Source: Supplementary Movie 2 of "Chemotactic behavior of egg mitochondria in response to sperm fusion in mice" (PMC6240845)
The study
The authors load living mouse eggs with fluorescent dyes and film mitochondria and calcium, with and without sperm, to study how the two are related around fertilization.

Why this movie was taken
It tests the link between mitochondrial membrane potential and calcium without sperm. An unfertilized metaphase II egg from a C57BL/6N female, cumulus cells removed and zona pellucida left on, is filmed in M2 medium. Red is MitoTracker Red CMXRos, which stains mitochondria depending on membrane potential; green is Oregon Green 488 BAPTA-1, AM, a calcium indicator. By the methods, 1 µM FCCP (an uncoupler of oxidative phosphorylation) is added after 5 min, left for 10 min, then replaced with fresh medium and the egg followed for 10 min more. The printed clock runs to about 37 min, longer than this protocol, so the exact times of addition and removal in the movie are uncertain. Laser confocal Z-stacks, shown as one merged panel. Scale bar probably 20 µm (as in the matching figure).

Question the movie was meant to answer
Do the mitochondrial and calcium signals change when FCCP is added and removed, and if so how and when?

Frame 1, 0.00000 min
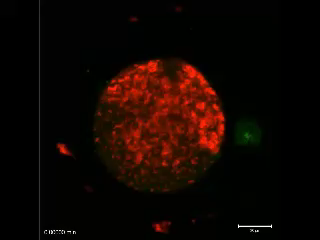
This unfertilized mouse egg is paused at metaphase II, and its mitochondria are energized while cytosolic calcium appears to be low. Mitochondria pump protons outward across their inner membrane, and the resulting potential drives ATP synthesis and draws calcium into the matrix. In other work on mouse eggs, that ATP also powers the pumps that return calcium to the endoplasmic reticulum or expel it, keeping resting calcium low until a sperm triggers oscillations. FCCP carries protons back across the inner membrane, so it should collapse the potential. With no sperm present, the experiment asks whether this alone disturbs calcium, and whether washout reverses it.

MitoTracker strongly labels mitochondria in clumps throughout the cytoplasm, densest along parts of the cortex and sparse along the opposite margin. A cortical notch excludes them, with dense clusters on both sides; it is probably the spindle region, though no DNA label confirms this. Oregon Green is only faint in the egg, consistent with resting calcium, although one frame cannot give a concentration. A small neighbouring body carries more of the calcium dye's signal and may be a polar body or leftover cumulus cell. Because CMXRos also binds protein thiols, some could stay in mitochondria after depolarization, so its later brightness may not track potential exactly.

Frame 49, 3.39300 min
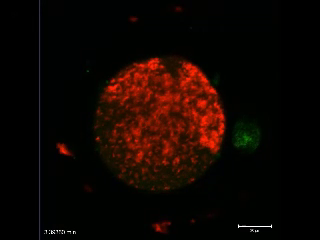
The egg holds its resting state: its mitochondria remain energized, and calcium shows no spontaneous rise. MitoTracker shows no sustained loss from the mitochondrial clusters, and Oregon Green stays faint throughout the cytoplasm; the crisper mitochondrial texture is mostly better image quality after the first frames. Proton pumping is probably still keeping pace with proton leak, and calcium removal with leak into the cytosol. This fits a baseline before FCCP acts, although the time of addition is uncertain.

The same clusters and the mitochondria-free cortical notch keep their places, so the cytoplasm is not reorganizing on this timescale.

The neighbouring body gradually brightens in the calcium dye while the egg does not. That could be a local calcium rise, but drift into focus or further dye processing could look the same. Its size and clear separation from the egg surface, about a zona's thickness, now favour a leftover cumulus cell over a polar body.

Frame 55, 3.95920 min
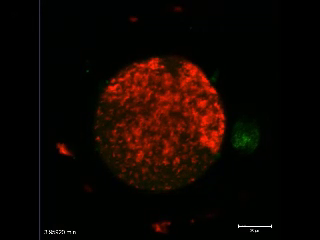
The egg remains at its metaphase II baseline over these 34 seconds, with mitochondria still energized and cytosolic calcium still apparently low. MitoTracker keeps its strength and pattern in the same cortical and central clusters, and Oregon Green shows no rise or wave in the cytoplasm between them. In other cells, FCCP usually depolarizes mitochondria within seconds to a few minutes. The lack of change therefore suggests that it has not yet been added or taken effect, as expected before the planned 5-minute addition, although CMXRos retention could hide an early loss of potential.

Individual clumps are still recognizable, so any mitochondrial movement is too small to redistribute them at this timescale.

The probable cumulus cell outside the egg does not clearly brighten further; it shifts slightly, as does a small dye-labelled fragment near the egg surface. Both probably drift passively in the medium or through the focal planes, which weakens the case for a calcium rise in that cell.

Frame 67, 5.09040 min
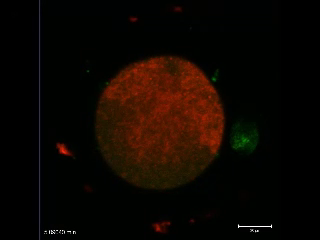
The egg's mitochondria are losing their membrane potential, almost certainly because FCCP has arrived and lets protons leak back into the matrix faster than the respiratory chain can pump them out. In the first half-minute, MitoTracker clumps dissolve in the outer cytoplasm, losing over a third of their contrast near the surface, while the central clusters stay crisp. The egg as a whole does not dim at this step: the haze in the mitochondria-free notch brightens by about a third, as expected if dye is spilling from the matrix into the cytosol. Half a minute later the clumps have dissolved everywhere and the egg has dimmed. That inward order fits an uncoupler diffusing in from the medium. Stained debris outside changes much less, arguing against a focus or laser change.

The dense cortical areas and the notch remain faintly visible, so the mitochondria have probably stayed put. Enough CMXRos is therefore releasable to report depolarization, easing my earlier worry about retention.

Oregon Green is already rising throughout the egg by the 5.09-minute scan, by about a third in the mitochondria-poor margin, with no wave or spike. MitoTracker in that margin has not increased, so this is probably a real, early calcium rise that begins with or just behind the depolarization.

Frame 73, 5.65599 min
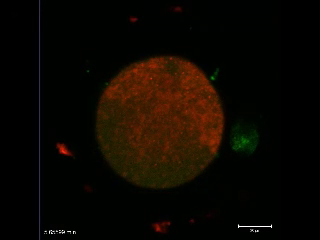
The egg's calcium is probably climbing now that its mitochondria are depolarized. Oregon Green makes its largest half-minute gain here and stands roughly three quarters above its starting brightness, evenly and without a wave. The rise is just as strong in the mitochondria-poor margin, where MitoTracker has stayed level, so it is not merely unmasked by fading MitoTracker. The neighbouring cell and the background do not brighten, arguing against a general gain in signal. Depolarized mitochondria can release calcium and stop taking it up, and falling ATP would slow the calcium pumps. In other work, mouse eggs rely almost entirely on mitochondria for ATP, and blocking that supply rapidly causes sustained calcium increases [PMC10754276]. FCCP could also change cytosolic pH and so the dye's brightness, which this movie cannot exclude. An endoplasmic reticulum release wave, like those sperm trigger, is not evident.

The mitochondrial collapse has passed from a fast phase to a slow one. MitoTracker dims by another tenth, mainly in the central clusters that dissolved last, while the dense cortical areas keep a weak signal. FCCP's proton leak has probably already dissipated most of the potential, so the slower loss would be freed dye leaving the cytosol. The remaining haze and scattered bright specks may be thiol-bound dye rather than surviving potential.

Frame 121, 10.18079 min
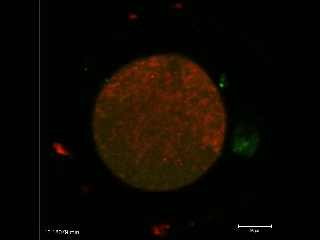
The egg's mitochondria stay depolarized through these four and a half minutes, with no rebound, as expected if FCCP is still present and proton pumping cannot outpace the leak. MitoTracker slowly evens out: the central cytoplasm and the dense cortex each lose roughly 15%, while the mitochondria-poor margin and the notch gain slightly. That fits freed dye spreading from where mitochondria are dense to where they are sparse, with some also leaving the egg. Weak patches at the dense cortex persist and may be thiol-bound dye.

Oregon Green reaches its peak within about a minute and then holds as an even plateau across the egg, with no spike, wave or oscillation at the sampled times. Calcium therefore probably stays raised for as long as the mitochondria remain uncoupled, yet does not run away. The remaining pumps, perhaps fuelled by residual ATP, may be balancing the leak at a new, higher level.

The egg's outline gradually widens by about 4%, mostly after 8 minutes. Debris well outside the egg moves outward by nearly 3% at the same time, so most of this is a change in optical scale and gives little evidence for swelling from impaired ion pumping.

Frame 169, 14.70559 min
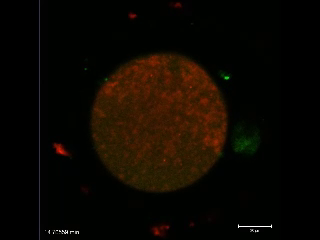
The egg's mitochondria remain depolarized, now about ten minutes after the collapse, with no recovery. This is what continuing FCCP exposure would produce, since any proton gradient the respiratory chain builds leaks away. MitoTracker is nearly level, with weak patches at the dense cortex, so the slow dye loss has almost stopped and what remains is probably mostly thiol-bound or freely spread dye. Planned washout at about 15 minutes has not left any visible effect.

Oregon Green stays even through the mitochondria-poor cytoplasm, with no wave or spike, and sinks by about 7% from its plateau, still far above the starting level. The neighbouring cell fades by a similar proportion, so bleaching or dye loss may explain the decline without any fall in calcium. If calcium rose at depolarization, the egg is still containing it; prolonged uncoupling has not triggered sperm-like oscillations at the sampled times.

The egg's outline widens by only about 1.5% while most debris barely moves. However, some bright specks fade, others appear and the notch becomes less distinct, suggesting a shifting optical section, so swelling remains unproven.

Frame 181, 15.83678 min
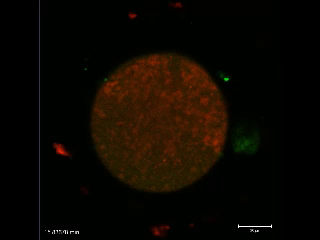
The egg's mitochondria are still depolarized, and no recovery is visible yet. MitoTracker sinks by a further 2% across the centre and the dense cortex, and neither the weak cortical patches nor the mitochondria-free notch gains contrast beyond what a small focal shift would give. If FCCP were already gone, respiration would rebuild the potential and draw cationic dye back into the matrix, so the clumps should brighten against the haze. Either the medium, planned to be exchanged at about 15 minutes, has not yet been changed, or FCCP is still leaving the membranes.

Oregon Green stays even and raised, with no wave or spike, and continues its slow drift downward by about 3%. The neighbouring cell fades at least as fast, so this need not mean that calcium is falling. Calcium handling therefore shows no clear step while the mitochondria remain uncoupled.

The egg's outline has stopped widening, which gives no support for progressive swelling.

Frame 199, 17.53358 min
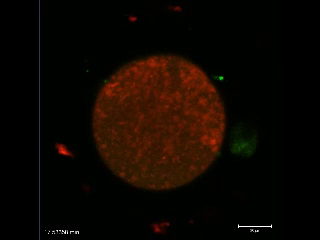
The egg's mitochondria are now probably beginning to repolarize. MitoTracker brightens through the last two scans, first near the surface, by about a fifth both at the dense cortex and at the mitochondria-poor margin, and half a minute later in the centre. Stained debris outside brightens far less, which argues against a laser or gain change. With FCCP washed out, respiration can outpace the remaining proton leak and draw cationic dye back into the matrix. The outside-in order mirrors the collapse and fits FCCP leaving from the surface first, although dye re-entering from the medium would look similar. Much of the gain is haze between the clumps rather than sharper clumps, so the matrix has recaptured only part of the dye and the recovery is partial. The weak clumps that reappear around the notch match the earlier ones, so mitochondria have stayed largely in place.

Just before this rise, egg and debris abruptly shrink inward together by about 3%, probably an optical or medium-exchange effect. A brief Oregon Green halo at the egg's rim in that step is probably a mismatch between channels, not a cortical calcium wave.

Oregon Green falls by about 7%, faster than before, even though MitoTracker is rising, so bleed-through cannot explain it. Renewed calcium uptake and ATP-driven pumping could be lowering calcium.

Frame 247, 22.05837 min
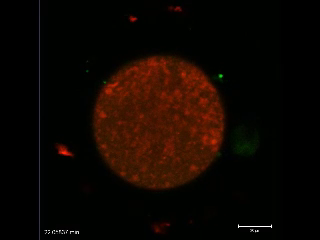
The egg keeps taking MitoTracker back up, now slowly: the signal rises by about a tenth, nearly all in the first two to three minutes, then levels off. Most stained debris does not brighten, so the change belongs to the egg. The largest proportional gain is at the mitochondria-poor margin, and the haze between clumps now exceeds its level before FCCP, while clump contrast remains far below its starting value. Respiration is probably sustaining some potential across the egg, but fully recharged mitochondria should pull free dye out of the cytosol and leave it darker. Repolarization therefore looks partial, unless much of the haze is dye that has bound to cytosolic proteins or comes from a different optical section.

Oregon Green declines slightly in the first minute and then holds level, with no wave or spike, still above its starting brightness. Falling calcium would fit renewed matrix uptake and ATP-driven pumping. However, the probable cumulus cell keeps fading, and more strongly, so bleaching, dye loss or focal drift could contribute to the egg's decline.

The notch becomes slightly shallower as its haze brightens. Spreading dye or a shifting section is likelier than mitochondria invading it. The egg's outline barely changes.

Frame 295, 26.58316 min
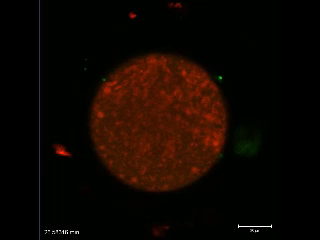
The egg's mitochondria have settled into a partly recovered state: MitoTracker stays nearly level through these four and a half minutes, with largely the same weak clusters labelled at the dense cortex and in the central cytoplasm above a bright, even haze. Respiration is probably holding the rebuilt potential against whatever leak residual FCCP causes, so at least some inner membranes and proton pumps seem to have survived uncoupling. The persistent haze suggests that the mitochondria are not drawing the remaining dye out of the cytosol, either because the potential is still low or because that dye is bound. Newly thiol-bound dye could also hide a small later drop in potential.

Oregon Green stays even and still above its starting level, with no wave, spike or clear further fall. Calcium therefore appears steady, and recharging has not set off oscillations at the sampled times.

The egg's outline widens by 3–4%, but its internal clusters and most outside debris, even pieces well beyond the zona, spread outward by a similar proportion. A change in optical scale explains this better than swelling.

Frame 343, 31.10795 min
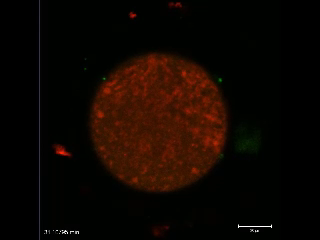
The egg holds its partly recovered state, with mitochondria still labelled and calcium steady, about a quarter of an hour after the planned washout. MitoTracker stays in largely the same cortical and central clusters and fades by about 4%, clumps and haze together, which fits slow bleaching or gradual dye loss better than a change in potential. No second collapse is visible, so respiration is probably keeping ahead of any leftover proton leak. The haze does not clear between the clumps, so there is no sign of the potential rebuilding further. Newly thiol-bound dye could still hide a small drop.

Oregon Green remains even, with no wave or spike, so neither the uncoupling nor the recovery has set off delayed sperm-like oscillations at the sampled times. The egg's signal drifts down by about 5% and the probable cumulus cell's by nearly twice that, so bleaching or dye loss is enough to explain the egg's drift.

The egg's outline and cluster positions barely change, so there is no sign of progressive swelling or cytoplasmic rearrangement.

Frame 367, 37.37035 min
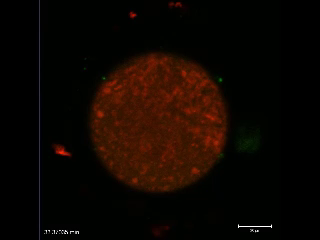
The egg ends the movie in its partly recovered state, with mitochondria still labelled and no calcium transient. MitoTracker dims by about 4%, clumps and haze alike, mostly in a single half-minute step in which some stained debris outside dims too. A small optical change is therefore likelier than renewed depolarization, which earlier dissolved the clumps within about a minute. The blurred final clock almost certainly reads 33.37 min, given the regular half-minute steps, so this interval covers only about two minutes.

Oregon Green stays even, with no wave or spike, while the probable cumulus cell keeps fading.

Overall, the movie supports rapid mitochondrial depolarization near 5 minutes and a partial dye return from about 17 minutes, mostly as haze rather than as sharp clumps. Calcium very probably rose as the mitochondria depolarized, since Oregon Green climbed where MitoTracker did not change, and it fell only part of the way back. Without sperm, uncoupling produced a sustained rise but no visible oscillations at the sampled times. In other work, sperm drive oscillations through IP3-mediated release from the endoplasmic reticulum [PMC10741559].

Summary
The metaphase II egg starts with energized mitochondria, whose proton pumping holds MitoTracker in bright clumps, and with low apparent calcium. Both stay steady to about 4 min. From about 4.5 min the mitochondria depolarize, almost certainly because FCCP lets protons leak back into the matrix. The clumps dissolve first in the outer cytoplasm and, half a minute later, everywhere, leaving a dim haze. Oregon Green rises evenly, without a wave, from about 5 min and within about a minute stands roughly three quarters above its starting brightness. That fits mitochondria releasing calcium, or taking up less, while falling ATP slows the pumps. The egg stays in this state to about 16 min, with Oregon Green sinking slowly. From about 17 min MitoTracker brightens again from the surface inward, probably because washout lets respiration rebuild some potential. It levels off near 20–22 min, but much of the gain is diffuse and the clumps stay far weaker than at the start. Oregon Green falls faster during the first two minutes of this return, then levels off above its starting brightness. Little changes afterward. The final clock almost certainly reads 33.37 rather than 37.37 min. Without sperm, no oscillations appear at the half-minute sampling.

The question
Largely answered for this egg, for signals more than for causes. MitoTracker clumps collapse between 4.5 and 5.1 min, stay dissolved to about 16.4 min, and partly return from about 17 min. Overall brightness regains roughly two thirds of what was lost, but clump contrast only about a sixth, so brightness alone overstates the recovery of potential. Calcium very probably rises with or just behind the collapse: Oregon Green climbs in the mitochondria-poor margin while MitoTracker there is unchanged, and the neighbouring cell does not brighten. The rise is sustained, as other work reports when mitochondrial ATP production is blocked in mouse eggs [PMC10754276]. It reverses only partly, and the later fall is less certain because the neighbouring cell also fades. A pH effect of FCCP on the dye is not excluded. The egg in Supplementary Movie 3, whose treatment I could not confirm, shows the same sequence. The exact FCCP times are inferred, and there is no vehicle control.

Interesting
First, mitochondria appear to lose potential from the surface inward, and the dye returns in the same order. This fits FCCP diffusing in and out, but central mitochondria could be more resistant, and returning dye could enter from the medium. Confidence is good for the order, low for the cause. Faster imaging with TMRM kept in the medium and graded FCCP doses would separate these.

Second, after washout the haze between clumps becomes about twice as bright as before FCCP, although recharged mitochondria should empty the cytosol of dye. The potential may be only partly restored, the dye may have bound to cytosolic proteins, or the optical section may have shifted. Confidence is high that much of the return is diffuse, low for the cause. TMRM with a matrix-targeted fluorescent protein, imaged in full 3D, would show which.

Third, calcium finds a raised plateau under FCCP instead of oscillating or running away. Falling ATP may slow the pumps while residual ATP still limits the rise, or mitochondria may release a fixed store. Confidence is moderate. A ratiometric calcium dye with an ATP sensor, comparing FCCP alone with FCCP plus oligomycin or calcium-free medium, would test this.

